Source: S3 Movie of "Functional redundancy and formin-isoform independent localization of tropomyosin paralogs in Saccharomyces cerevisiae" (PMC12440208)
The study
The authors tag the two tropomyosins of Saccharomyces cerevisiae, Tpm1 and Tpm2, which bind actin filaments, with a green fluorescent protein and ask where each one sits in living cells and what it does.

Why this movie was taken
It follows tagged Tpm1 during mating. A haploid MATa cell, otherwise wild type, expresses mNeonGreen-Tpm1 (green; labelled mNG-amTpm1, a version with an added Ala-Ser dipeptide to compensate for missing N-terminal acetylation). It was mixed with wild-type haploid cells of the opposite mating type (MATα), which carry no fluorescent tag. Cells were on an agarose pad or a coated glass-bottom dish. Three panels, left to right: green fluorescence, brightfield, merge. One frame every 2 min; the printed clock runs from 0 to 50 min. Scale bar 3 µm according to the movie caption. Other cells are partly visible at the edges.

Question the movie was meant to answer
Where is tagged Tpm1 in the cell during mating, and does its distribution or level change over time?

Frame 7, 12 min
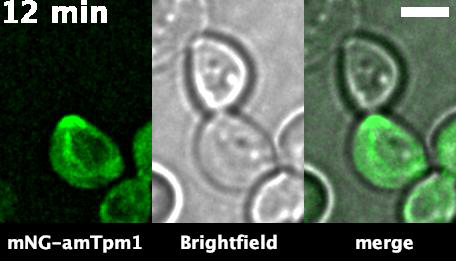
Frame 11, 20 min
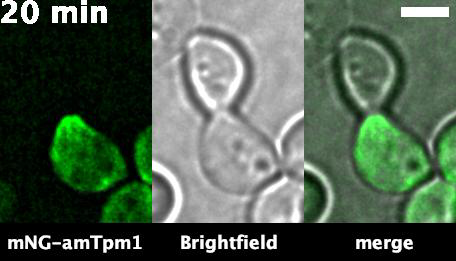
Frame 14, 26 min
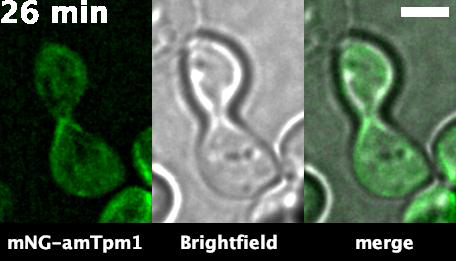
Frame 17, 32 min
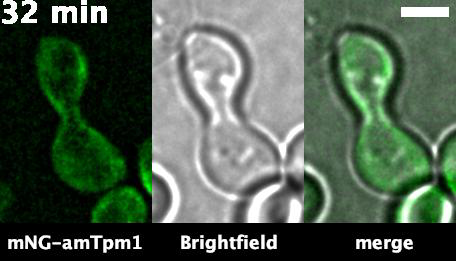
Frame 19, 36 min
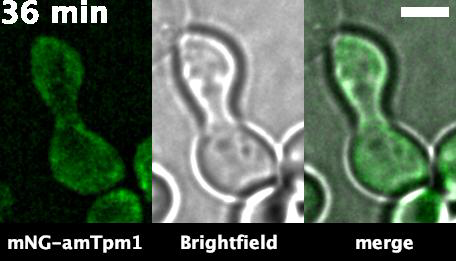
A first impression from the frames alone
Fusion coincides with loss of Tpm1 texture, which dilution alone would not explain. Seen: at 18-20 min the MATa cell has a dense cap, streaks and distal patches. At 22 min the cap is already weak while the MATa half is still much brighter than the partner. By 24 min the MATa half is dim and smooth, with only a small neck focus and few fine streaks. Established: diluting tagged Tpm1, or mixing it with the partner's untagged Tpm1, should dim bound and soluble pools together if binding sites are unchanged, so relative contrast should largely persist. Inference: cytoplasmic mixing may trigger partial disassembly of the polarised cable array, or detachment of Tpm1 from it. Loss of pheromone-driven polarity is one possible cause. The clipped display, lower signal over noise and changing focus could exaggerate the loss.

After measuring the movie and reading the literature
Mating cap of tropomyosin fades as yeast fuse
In two of two mating yeast pairs measured, the bright patch of the actin-binding protein tropomyosin at the contact faded after the cells joined by more than sharing the protein with the partner would predict (clearly in one pair, marginally in the other), while texture in the rest of the cell fell only slightly.

What cannot be tested comes first. There is no actin, polarity or soluble-dye marker, no raw stack and no pair tagged on both sides, so cause and mechanism stay open. The evidence is two pairs, one Tpm1 (S3) and one Tpm2 (S4).

The first thing that happens at fusion is mixing. In both pairs the MATa half dims as the partner brightens to match, and the summed signal is roughly conserved (S3 400k before, 362-402k after mixing; S4 417k, then 384-409k). Nearly all the dimming is protein shared between two cells.

The second is a change of pattern. Dilution alone should keep the ratio of cap to cell body. In S3 that ratio falls from about 2.8 to 2.1 by 24 min and 1.35 by 38 min, clearly below a simulation that dims the pre-fusion frames and adds noise. In S4 it falls to about 1.5, only at the lower edge of simulation (1.585-2.623), and the S4 cap had dipped to 1.59 ten minutes before fusion. The bright tail of the whole half is below simulation in both. In the first frame with partner signal the cap ratio is still within range in both, so the excess loss is resolved only afterwards. Saturation before fusion (S3) hides loss and cannot create it.

The claim that the whole MATa half goes smooth is too strong. Body contrast drops 7% in S3 and 19% in S4. In S3 it dips, partly returns at 30-34 min and is mostly low again later; in S4 it does not return. Frames rescaled to their own brightness still show streaks. The equally dim partner has strong texture in S3 but not in S4.

The best reading, at about 65%, is that the formin-made cap comes apart after fusion while tropomyosin redistributes. Exchange with the partner's untagged protein remains possible: the strain has both forms and the authors propose that mixed dimers bind better. Deconvolution and the thin neck are not modelled.

The core event is not new. Fig 3C-D plot the focus falling around fusion and Fig 3A-B show it. The nearest opened paper states that the fission-yeast tropomyosin focus disassembles upon fusion, and polarity proteins disperse there too. What is left as new is a decomposition: about 60-65% of the raw focus fall is dilution and the rest a relative loss (inference). A plot of raw focus intensity would combine the two. With two pairs and processed images, interest is low to modest.

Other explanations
(a) Dilution only, ~10%. For: totals conserved, halves equal, and dilution is about 60% of the raw focus fall in S3 and about 65% in S4 on a log scale (inference; in S3 an upper figure because the cap was clipped). S4 cap ratio is only marginal. Against: bright tail below range in both pairs.

(b) Exchange or competition with the partner's untagged Tpm without actin loss, ~14%. The strain table lists the tagged copy integrated with no tpm1 deletion (YSP355), and the paper suggests tagged/untagged heterodimers bind better. For: body texture falls in both pairs. Against: S3 partner quickly shows contrasted cables, and loss is greatest at the cap. Not excluded.

(c) Imaging (deconvolution, focus, thin neck), ~11%. For: Fig 3A is deconvolved, probably the movie too; the simulation models neither deconvolution nor neck geometry; a narrow neck reads low. Against: clipping works the other way; the equally dim S3 partner keeps texture, though its narrow shape may help; a dim tagged neighbour in S4 keeps contrast, variable at 0.135-0.25. The S3 neighbour was too variable (0.13-0.30) to exclude focus change.

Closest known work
Nearest: PMC9592052 (opened), mNG-Cdc8 tropomyosin in S. pombe; 'the fusion focus disassembles upon fusion' and the signal disappears at fusion. Same event and tag type; different species. Left as new: the split into dilution and relative loss, and the modest body-texture drop, in two S. cerevisiae pairs.
PMC7815208 (opened): in S. pombe the fusion focus disappears after gamete fusion; Scd2/Myo52 disperse through the zygote. Other markers and species.
PMC3718343 (opened): review; cables, Bni1 and Tpm1 needed for S. cerevisiae fusion; passages read do not describe Tpm1 after fusion.
PMC4751553 (opened): Fus2 at the shmoo tip, actin dependent; no post-fusion tropomyosin in passages read.
PMC9671092 and PMC5409535, opened: fission-yeast focus formation, not dissolution in budding yeast, in passages read.
PMC9027094 (opened): polarity tracking before fusion.
PMC4384723 (Dudin 2015) and PMC1446097 could not be opened.

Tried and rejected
Fixed-shape mask registration drifted in y and was replaced by watershed-split halves. A cap measure centred on the mask tip failed at frame 12, where the mask ran into the faint partner (cap/body 0.40), and was replaced by the brightest 100 px of a neck zone. The S3 neighbour was cropped and too variable as a focus control. S1 was opened but not used. That clipping exaggerates the loss was rejected: it works the other way. Dropped on recheck: that the excess cap loss begins in the first fusion frame in both movies (ratios still inside the simulated range); that body texture recovers generally (S3 only, and transient); that partner cables are strong in both pairs (S3 only).

